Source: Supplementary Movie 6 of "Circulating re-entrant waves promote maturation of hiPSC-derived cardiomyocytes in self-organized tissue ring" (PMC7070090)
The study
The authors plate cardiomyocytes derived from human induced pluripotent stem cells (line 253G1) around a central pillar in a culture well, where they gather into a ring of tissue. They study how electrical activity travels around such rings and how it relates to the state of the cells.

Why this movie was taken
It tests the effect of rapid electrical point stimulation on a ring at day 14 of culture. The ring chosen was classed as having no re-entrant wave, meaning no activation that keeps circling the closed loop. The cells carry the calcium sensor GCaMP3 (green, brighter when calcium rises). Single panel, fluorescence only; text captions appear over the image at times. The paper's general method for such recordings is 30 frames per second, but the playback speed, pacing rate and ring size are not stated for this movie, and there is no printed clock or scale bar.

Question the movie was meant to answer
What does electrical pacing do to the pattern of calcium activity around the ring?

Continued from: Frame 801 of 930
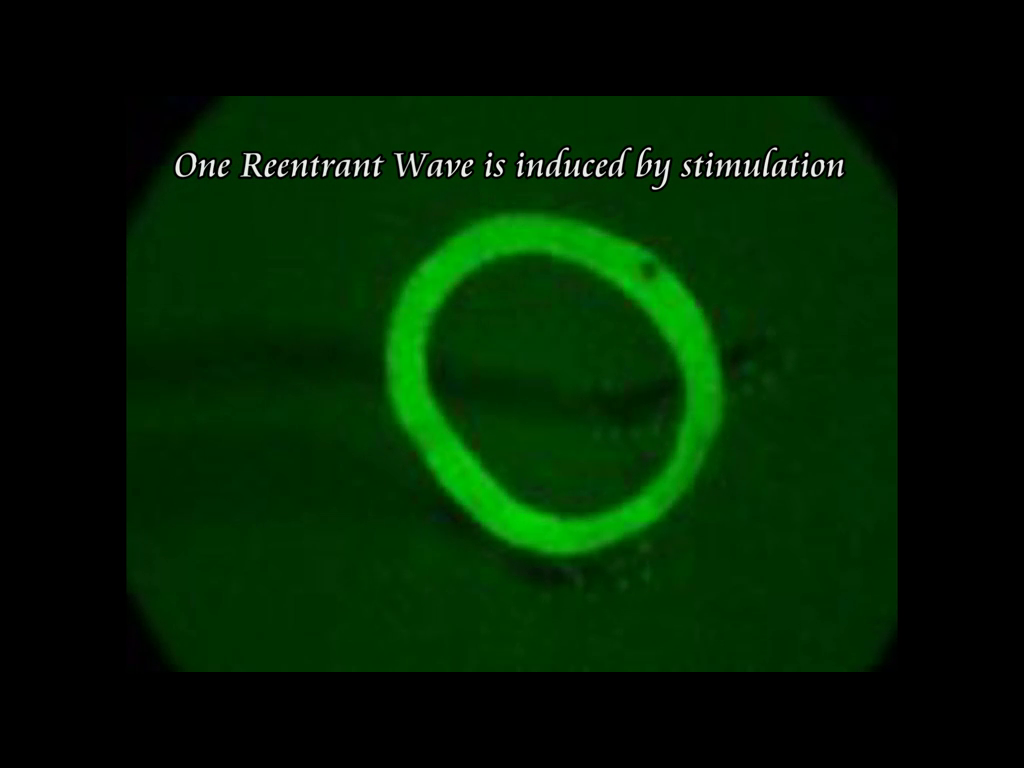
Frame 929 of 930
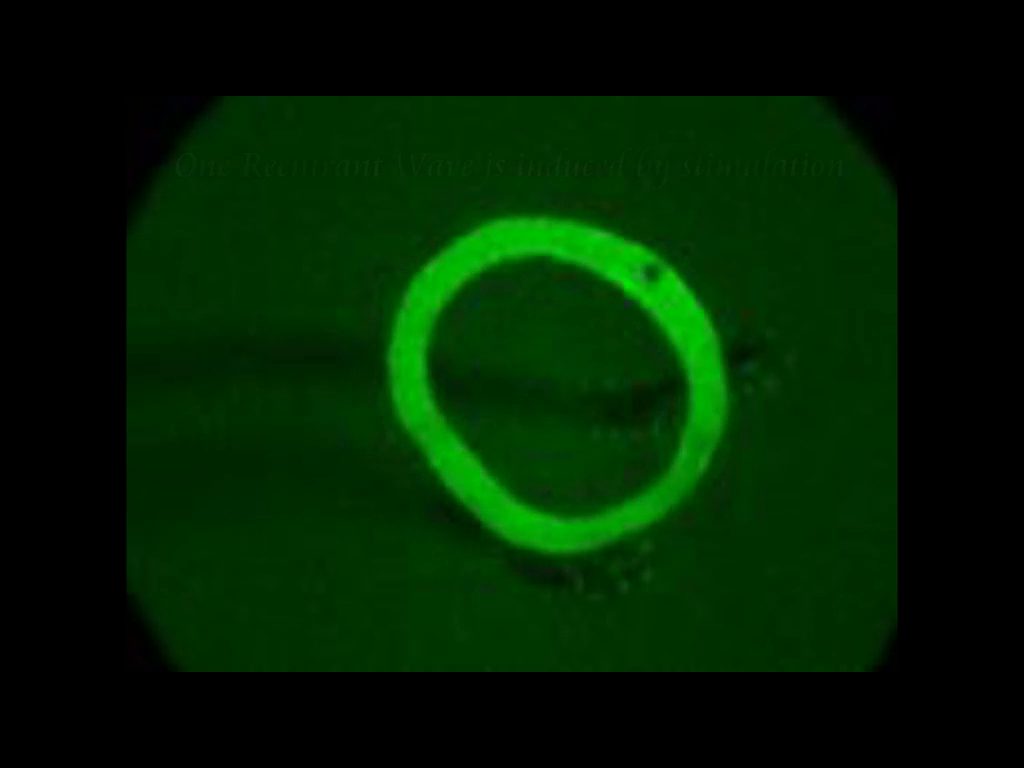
The ring's cardiomyocytes sustain the fast rhythm to the end, about 38 cycles after the "OFF" caption, now at about 10 frames per cycle. In the latest cycle GCaMP3 signal is stronger in the upper right and right walls, then builds in the lower left as the right weakens, and shifts back over the top to the upper right while the lower left dims. The clockwise order thus survives. The right wall follows the lower wall by about 7.5 frames, three quarters of the cycle, and the lower wall fires again 2.5 frames later, so activity is close to continuous around the loop.

Pacing was thus followed by a switch from separate beats, each with a ring-wide rest, to a self-sustaining rhythm, and outlasting the stimulus is the strongest evidence. One front crossing the lower right segment and re-exciting recovered cells is the authors' reading and fits. Against certainty, the lower wall activates nearly as one, and its end beside that segment is not the first to rise, as a front entering there should make it. A rapid focus in the lower wall with block beside it therefore remains possible.

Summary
The cardiomyocytes form a closed, electrically coupled ring. Calcium release follows each activation, as GCaMP3 reports, and drives contraction. In the unpaced baseline the ring beats about every 25 frames, and each beat rises nearly ring-wide and falls to a shared trough. The first three beats spread up both sides from the lower wall and meet near the top. From about frame 163, still unpaced, activation runs only clockwise, from the lower wall through the left and top to the right, and ends at a short lower right segment that responds weakly. Near frame 293, soon after the "ON" caption appears, the interval halves to about 12 frames and calcium stops returning to its low trough. The "OFF" caption appears near frame 503, yet the rhythm continues without a pause to frame 929 and quickens to about 10 frames. The clockwise lag from lower to right wall grows from about 4 frames before pacing to 7.5 at the end, when some part of the ring is always active. The band sways every cycle but does not regain its relaxed outline.

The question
The movie answers it partly, and most of the way. Pacing is followed by a change from separate beats with ring-wide rests to a rhythm more than twice as fast, with raised calcium between activations, and this outlasts stimulation by about 38 cycles. That persistence, and the near-flat signal of the ring as a whole, support the authors' caption of one re-entrant wave. The clockwise order alone does not, because the unpaced beats already had it; one-way conduction arose before the "ON" caption. The return across the lower right segment is not resolved: the lower wall fires almost as one, and the right wall is followed by it after a sharp step. In another ring of this study, classed as having one re-entrant wave, activation instead advances evenly around the whole loop. A rapid focus in the lower wall, beside a block, remains possible.

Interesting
First, conduction became one-way between two spontaneous beats, before the stimulation caption. The weakly responding segment is the probable site, with marginal coupling or electrode disturbance as possible causes. Such a block could have prepared the ring for re-entry. Confidence is high in the change, low in its cause. Voltage mapping of that segment, with and without the electrode in place, would test it.

Second, the rhythm quickens smoothly from about 12.5 to 10 frames, starting under the "ON" caption and passing through "OFF" without a step. The activity may have freed itself from the pulses early. Yet the clockwise lag lengthens as the cycle shortens, so a re-entrant front would have to cross the lower right ever faster, whereas a quickening focus would need only rate-dependent slowing. Confidence is high in the timing, low in the mechanism. Recorded pulse times, and cutting the ring at the lower right or left wall, would separate them: re-entry should stop with either cut.

Third, calcium stays high between activations long after pacing. Incomplete clearance is likely, but slow GCaMP3 adds to it. Confidence is high in the signal, moderate in its cause. A faster or ratiometric calcium sensor with voltage imaging, then terminating the wave, would test it.

Fourth, the ring shifts sideways by about 5% of its diameter between about frames 475 and 660, while the electrode leads do not move. Uneven attachments under sustained tension, slippage or handling are possible. Confidence is high in the shift, low in its cause. Blebbistatin and unpaced controls would test it.

